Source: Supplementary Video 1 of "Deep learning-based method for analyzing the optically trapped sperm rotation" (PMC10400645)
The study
The authors hold single human sperm in optical tweezers (532 nm laser), outline the head in each image with a trained neural network (U-Net++), fit an ellipse to it, and use the change in the ellipse's angle between frames to measure head rotation.

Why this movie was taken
It appears to be an example recording of a sperm at the trap. The caption gives only the video number, so which sperm, laser power and storage condition are shown is unsure; the main experiments were at 23 °C with 400 mW laser output. Sperm were diluted in fertilization medium and viewed with LED light through a 100× oil objective. There is a single panel. No fluorescent marker is described; the purple and red tones appear to be display colours. The red square matches the paper's 150 × 150 pixel region around the trap centre; sperm outside it are not the one measured. The camera ran at 163 frames per second, but the movie's playback timing is not stated. No clock or scale bar; a human sperm head is about 4–5 µm long.

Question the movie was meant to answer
Does the head of the sperm in the square change its orientation over time, and if so, how?

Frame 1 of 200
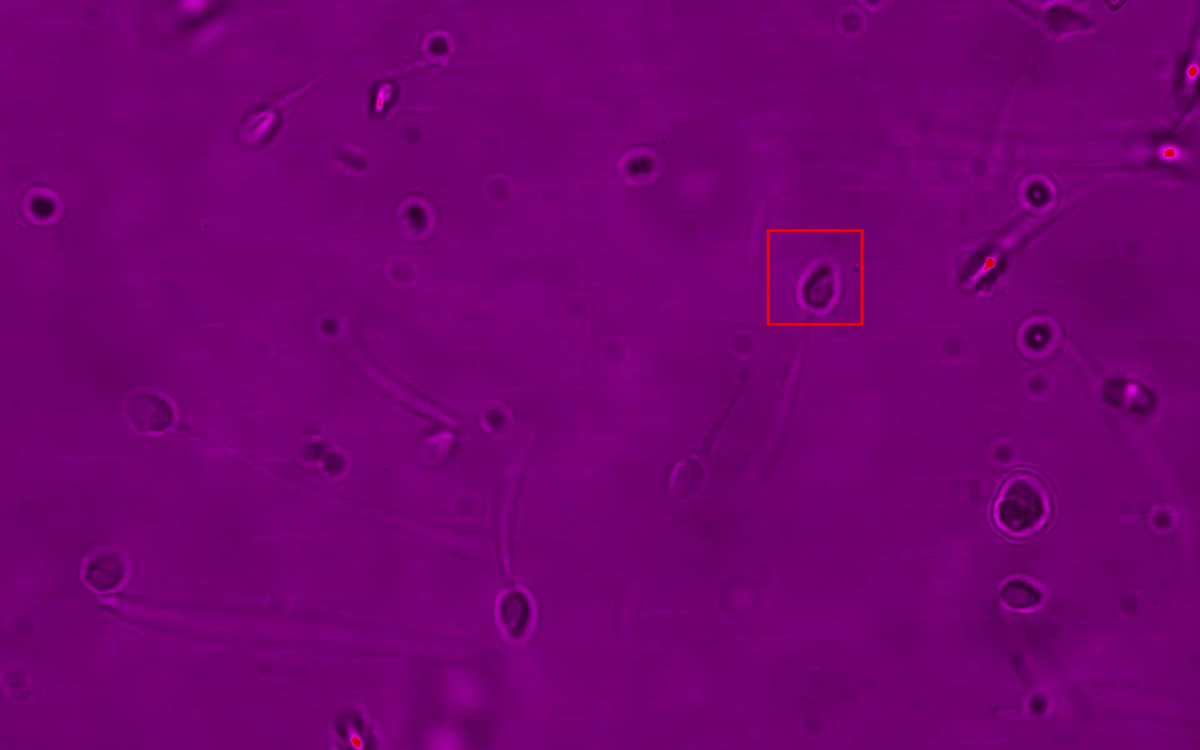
The human sperm in the square is a motor and its cargo. Its flattened head packs DNA into dense chromatin beneath the acrosome, and its midpiece carries mitochondria. Its flagellum bends when dynein motors, powered by ATP from glycolysis and mitochondria, slide microtubule doublets of the axoneme past each other. In free-swimming human sperm, the beat is partly three-dimensional, so its torque can roll the cell about its long axis as it advances. Optical tweezers pull on the high-refractive-index head and resist its forward travel, but the cell may still turn; in other work human sperm held horizontally in a trap kept rolling at about 8 turns per second (PMC9790903). Head orientation can therefore report flagellar torque, although optical torque, flow or Brownian motion could also turn it.

Now the boxed head presents an oval outline, suggesting that much of its broad face is toward us, with its front end leaning about 15° clockwise of vertical in the image. A faint, blurred flagellum appears to trail from its lower end, probably because it lies out of focus or is moving. Neighbouring sperm show other orientations, including narrow, bright-centred heads that are probably edge-on. The granular round body is only about as wide as a sperm head is long, roughly 5 µm, which is small for a leukocyte; a cytoplasmic remnant or small germ-cell fragment is more likely, and I call it the granular cell for short. One frame cannot show whether the boxed sperm is beating, rotating or firmly trapped; this is the starting orientation.

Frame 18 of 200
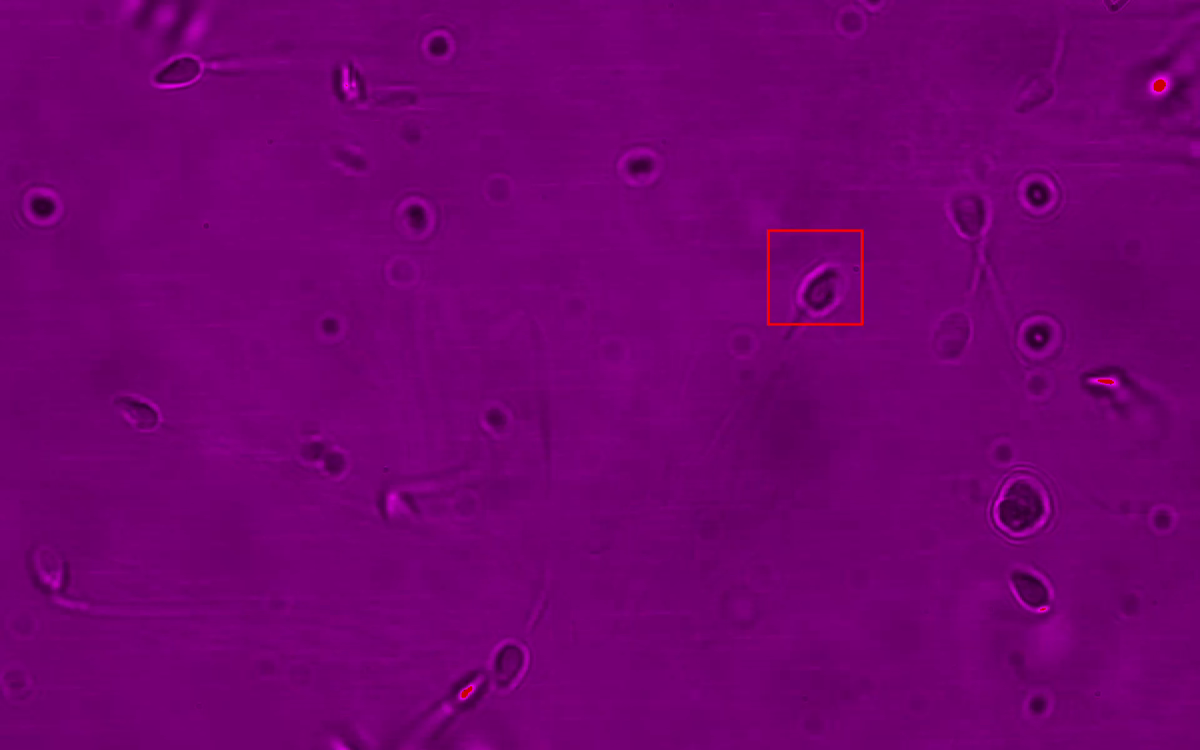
The boxed sperm is held in place but not held still: its head pivots while its centre shifts by only about a tenth of a head length. After little change at first, its front end leans clockwise in two steps, to about 26° and then to roughly 35-40°, so the long axis ends 20-25° further from vertical. It also changes outline on the way. At the first step the head is a slim, pointed teardrop with a long, clear tail; at the second it is a broader oval again with a tail that soon fades. The likely cause is a partial roll, turning the flattened, tapering head toward side view and back, though a focal shift could add. It never turns clearly edge-on.

The neck and proximal flagellum swing with the head and now trail obliquely below it. This confirms where the tail attaches and makes a sideways push from flagellar bending a likely cause, with the trap resisting translation more than rotation. Optical torque could contribute.

Free neighbours travel and roll: two sperm beside the box go from narrow, bright profiles to broad ovals with crossed tails. The round particles and the granular cell show no Brownian jitter at all, so they are probably stuck to the glass and cannot show whether fluid is flowing. So far this is a partial tilt, and it could still prove to be half of a rocking motion.

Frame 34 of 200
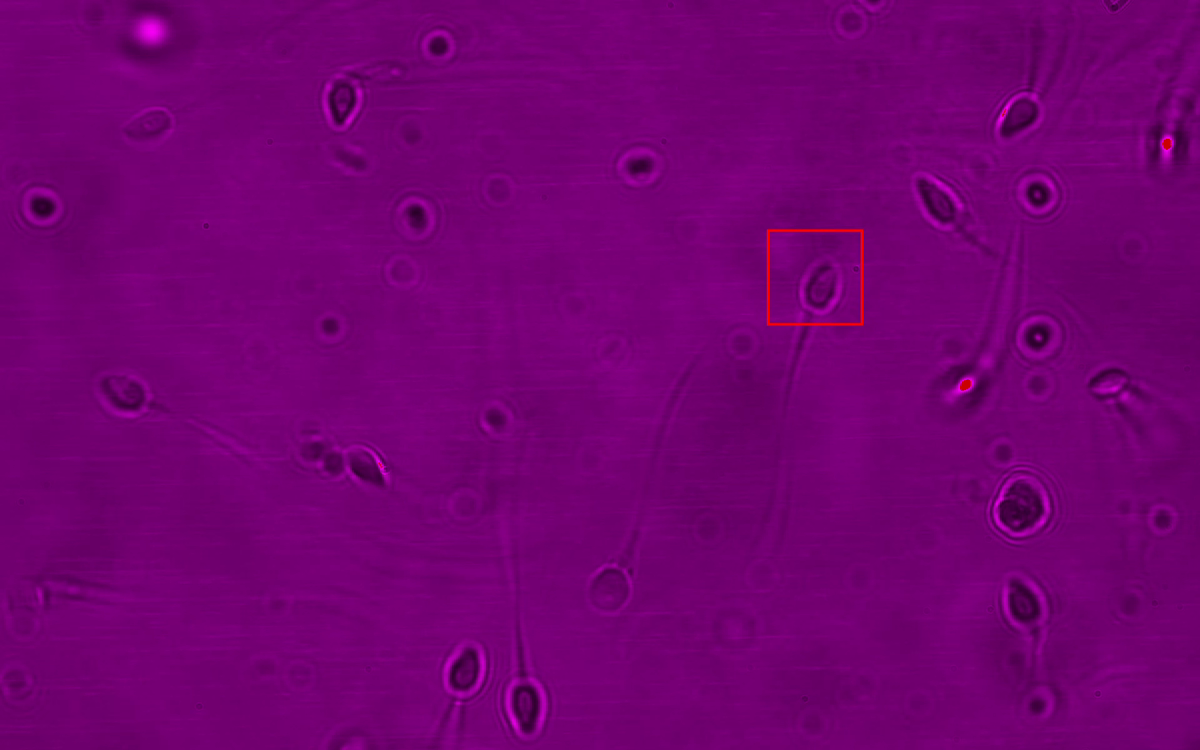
The boxed sperm swings back, which makes the earlier tilt look like one half of a rocking motion rather than the start of a steady turn. Its head reverses counterclockwise by roughly 20°, its long axis close to its starting angle, while its centre stays in the trap. The flagellum swings with it: first a faint fan of lines behind the neck, then a single long, gently curved tail pointing almost straight away from the head. The fan suggests a tail sweeping from side to side, so alternating dynein-driven bends probably pivot the head about the trap. The head stays a fairly broad oval throughout, so this is mainly an in-plane swing, and the long clear tail can lie behind a broad head.

Nearby free sperm roll further: beside the box, one changes from a broad, faint oval to a compact, bright profile while others move in different directions, which bulk flow would not do. Because the movie holds almost the same image and then jumps, beat rate cannot be read, and a fuller turn between jumps cannot be excluded.

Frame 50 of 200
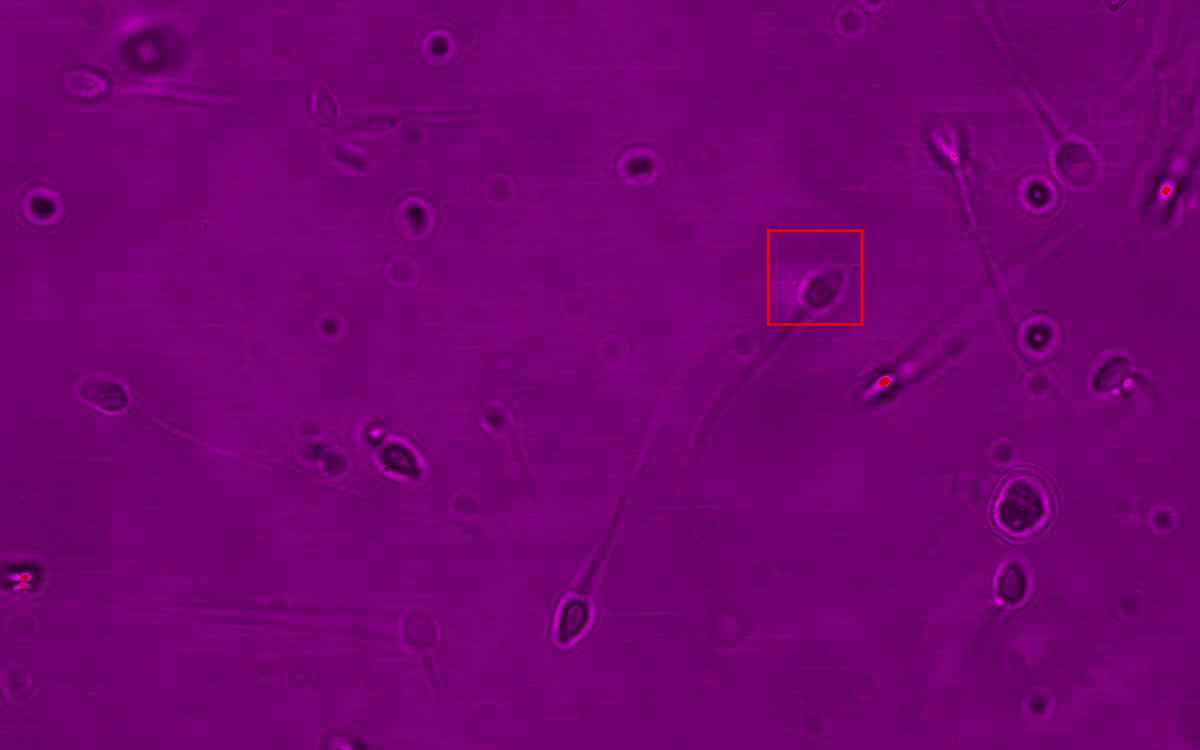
The trapped sperm swings clockwise again, and slightly further than before, which strengthens the case for rocking driven by its own flagellum. After little change in angle, its head turns by roughly 20°, leaving the long axis about 40-45° from vertical while its centre hardly moves. The neck and proximal flagellum turn with the head as one piece, and the tail then curves back downward. That curve is probably a dynein-driven bend: as it pushes sideways on the fluid, the reaction torque turns the head while the trap resists its travel. The larger tilt could also mean that an asymmetric beat is adding a net turn to the rocking.

The head stays broad, but its rim softens and its interior contrast changes, so a small roll or tilt in depth is possible. Free neighbours change position and profile more strongly, and in different directions, as expected if each is driven by its own flagellum.

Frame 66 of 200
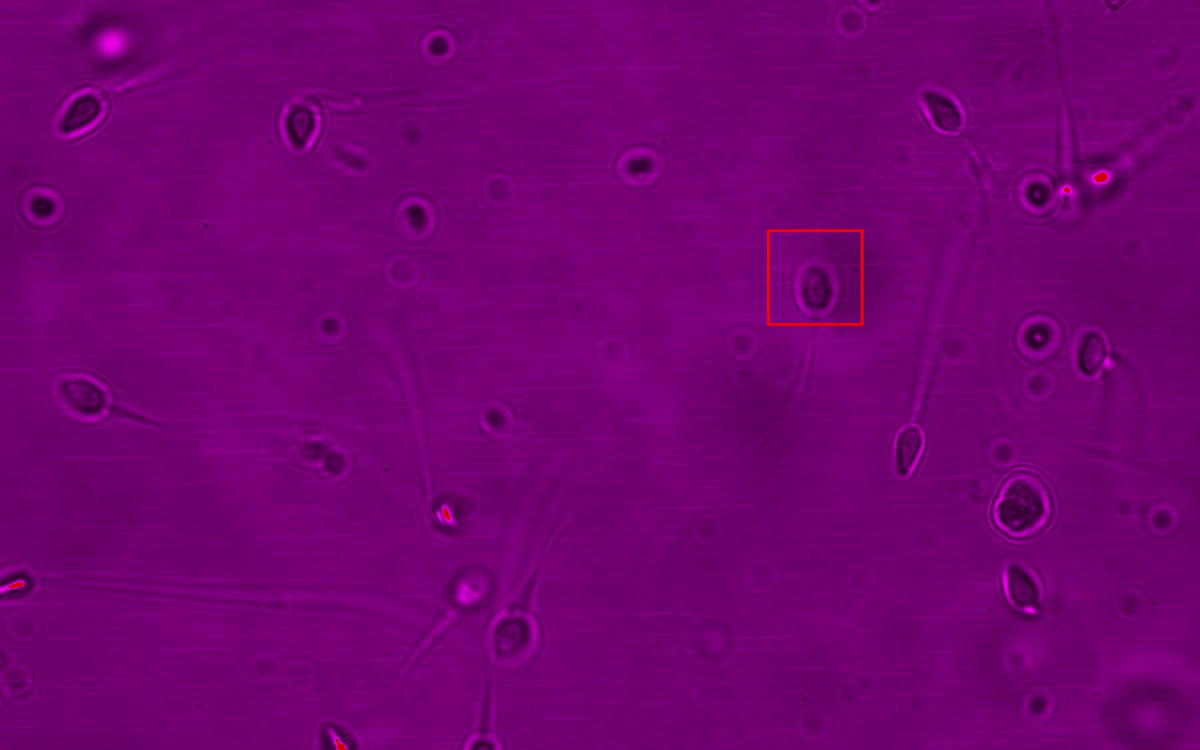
The trapped sperm completes another rocking swing: its head turns back counterclockwise, first by only about 5-10° and then by roughly 40° more in one jump, until its long axis is vertical and well past its starting tilt. This is the largest jump so far, and it weakens my earlier suggestion that an asymmetric beat was adding a net turn. The neck and tail swing under the head too, the curved tail first straightening and then fading a short way behind the neck, probably as dynein-driven bends carry it out of focus.

Midway, the head looks darker and more teardrop-shaped, then becomes a softer oval, so it may roll or tilt in depth as it pivots. The trap still holds its centre.

An untrapped sperm above the granular cell offers a useful comparison: it stays almost in place, yet its head also pivots toward vertical while its tail curves behind it. Rocking therefore does not require laser torque, although laser torque could still contribute in the trapped cell.

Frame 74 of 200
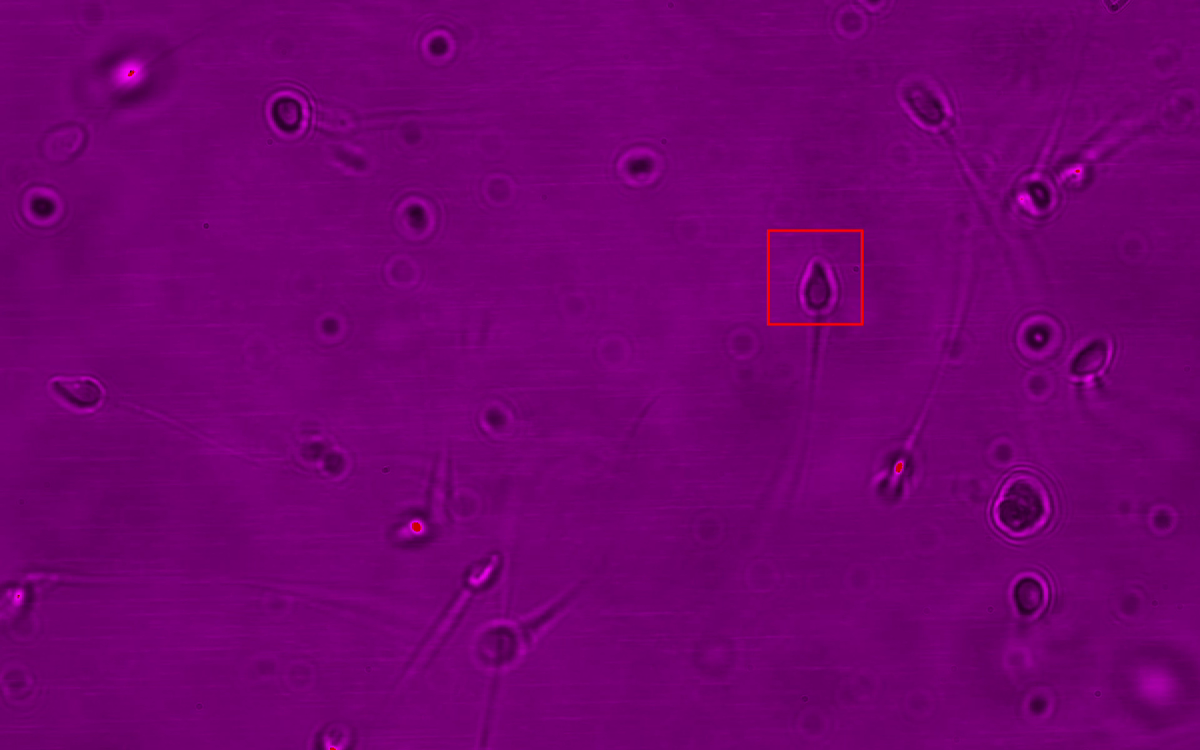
The trapped sperm now changes mainly in depth rather than in the image plane: its long axis stays near vertical, but its soft oval head becomes a sharper teardrop, about 15% narrower and pointed away from the neck. A human sperm head is flattened, most strongly toward the acrosomal end, so a partial roll toward side view would give this tapered outline. A shift in focus could explain the sharpening, though less easily the pointed shape. Teardrop views also appeared briefly during both earlier clockwise swings, so the head probably rolls repeatedly, whether back and forth or right round. The fitted in-plane angle would largely miss such a roll.

The flagellum now comes into view as a long, gently curved line below the neck, suggesting that its beat has brought more of it into the focal plane.

The free sperm just below the box flips from a teardrop to a bright, narrow profile with little change in axis, so rolling does not require the trap. All of this comes in one jump after nearly identical images, so speed and direction stay unknown.

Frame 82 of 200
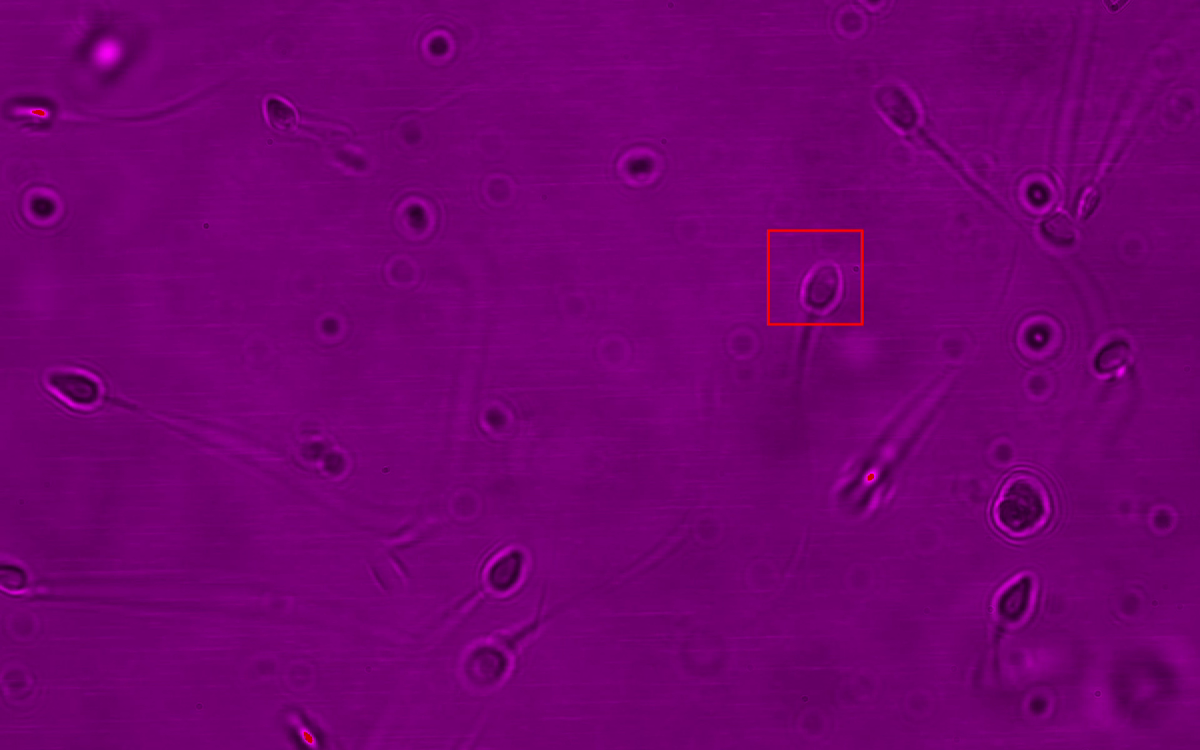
The trapped sperm turns in two ways at once: it leaves the teardrop view for a broad, soft-edged oval while pivoting clockwise again by roughly 15-20°. The broad outline suggests that more of the flat face is toward us again, so the teardrop was a passing orientation. This supports repeated rolling, although back-and-forth and full-turn rolling would look alike here, and defocus may add to the softer rim. The neck and near part of the tail swing with the head and curve downward before fading from view. A three-dimensional flagellar beat could produce both movements, its sideways component pivoting the head and its twisting component rolling it while the trap holds the centre.

The untrapped sperm below the granular cell makes a similar change nearly in place, leaning clockwise, but goes the opposite way in outline, from rounded to teardrop. Neighbours thus roll out of step, as expected if each cell's own motor drives it. The change again follows near-identical images, so its rate is unreadable.

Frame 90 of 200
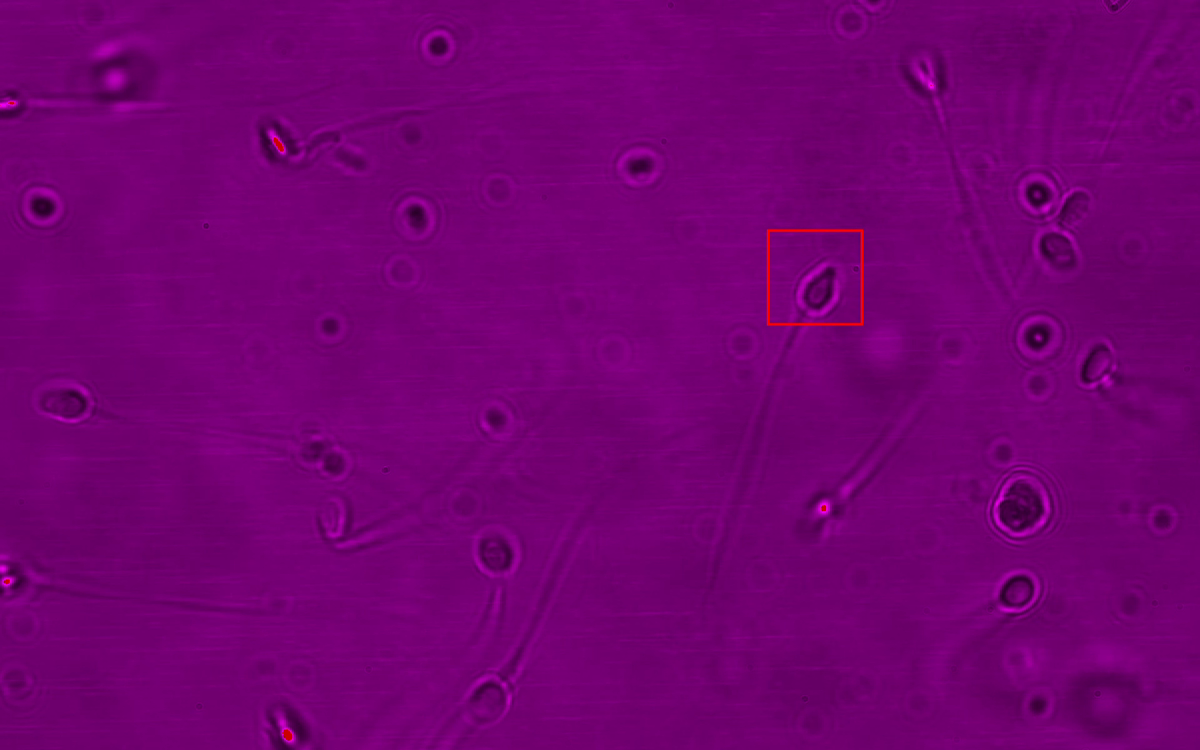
The trapped sperm rolls back to its tapered side while leaning about 10° further clockwise, so it has now gone from teardrop to broad oval to teardrop. This strengthens the case for repeated rolling, although back-and-forth and full-turn rolling still look the same. The flagellum again comes into view as a long, gently curved line nearly in line with the head, as it did with the last teardrop; with the last oval it faded soon after the neck. If this pairing held, it would tie head roll to the phase of a three-dimensional beat. But two earlier broad views, during the first return swing and the second tilt, also had long clear tails, so the link is loose at best. A focus shift could also sharpen both together, but would not easily taper the head.

The free sperm just below advances head-first by about one head length, while the trapped head's centre barely moves, consistent with the trap resisting travel but permitting rotation. The sperm beneath the granular cell goes from teardrop to a small, rounded oval, again out of step. Once more, the change comes in one jump.

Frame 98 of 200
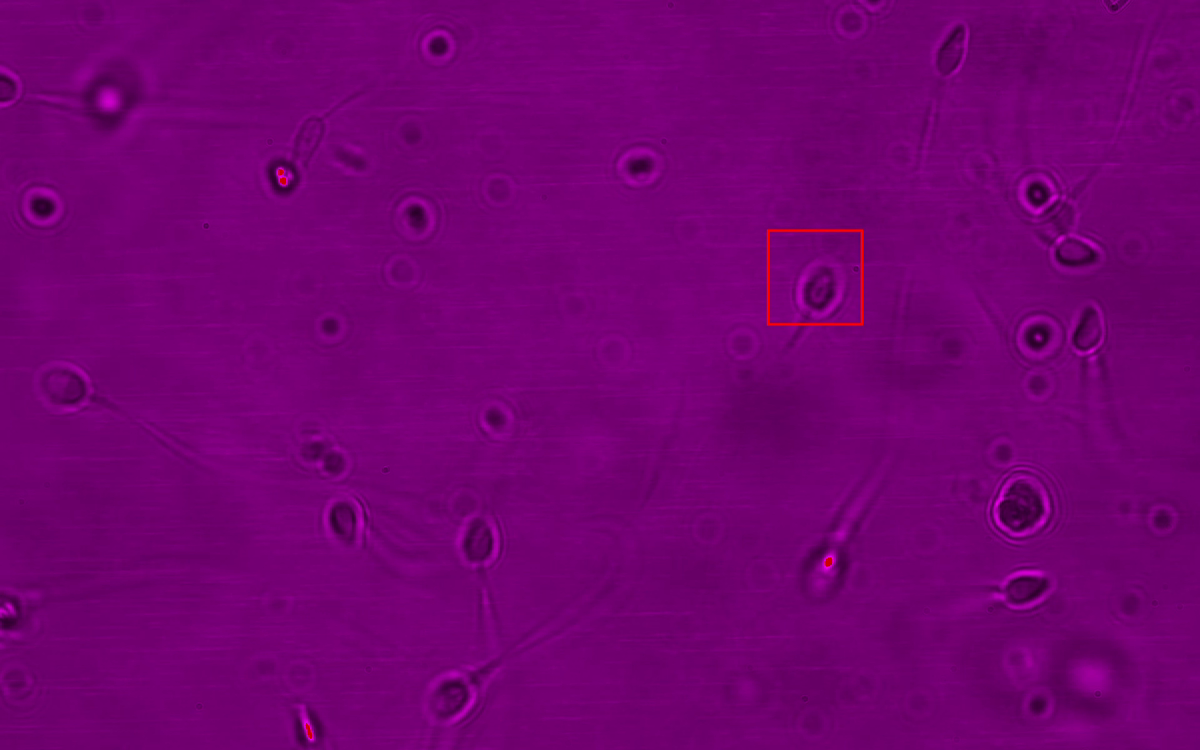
The trapped sperm now bends at its neck while rolling back to the broad view. Its teardrop head becomes a softer oval and turns counterclockwise by about 12-17°, while the first stretch of tail keeps nearly its former slant before fading, leaving a kink of roughly 10° between them. In earlier swings neck and head mostly turned together. Such a kink is what an active bend near the base of the flagellum would produce, and laser torque turning the whole cell as one piece would not. The laser could still add to the head's turn.

The oval again comes with a tail that soon fades, although a focus shift could contribute to both. Since a broad head has also been seen with a long clear tail, this does not show that roll is locked to beat phase, and one jump after near-identical images cannot show its direction.

The free sperm just below advances about another head length, while the trapped head's centre holds. The sperm beneath the granular cell pivots clockwise into a teardrop, opposite to the trapped cell in both respects.

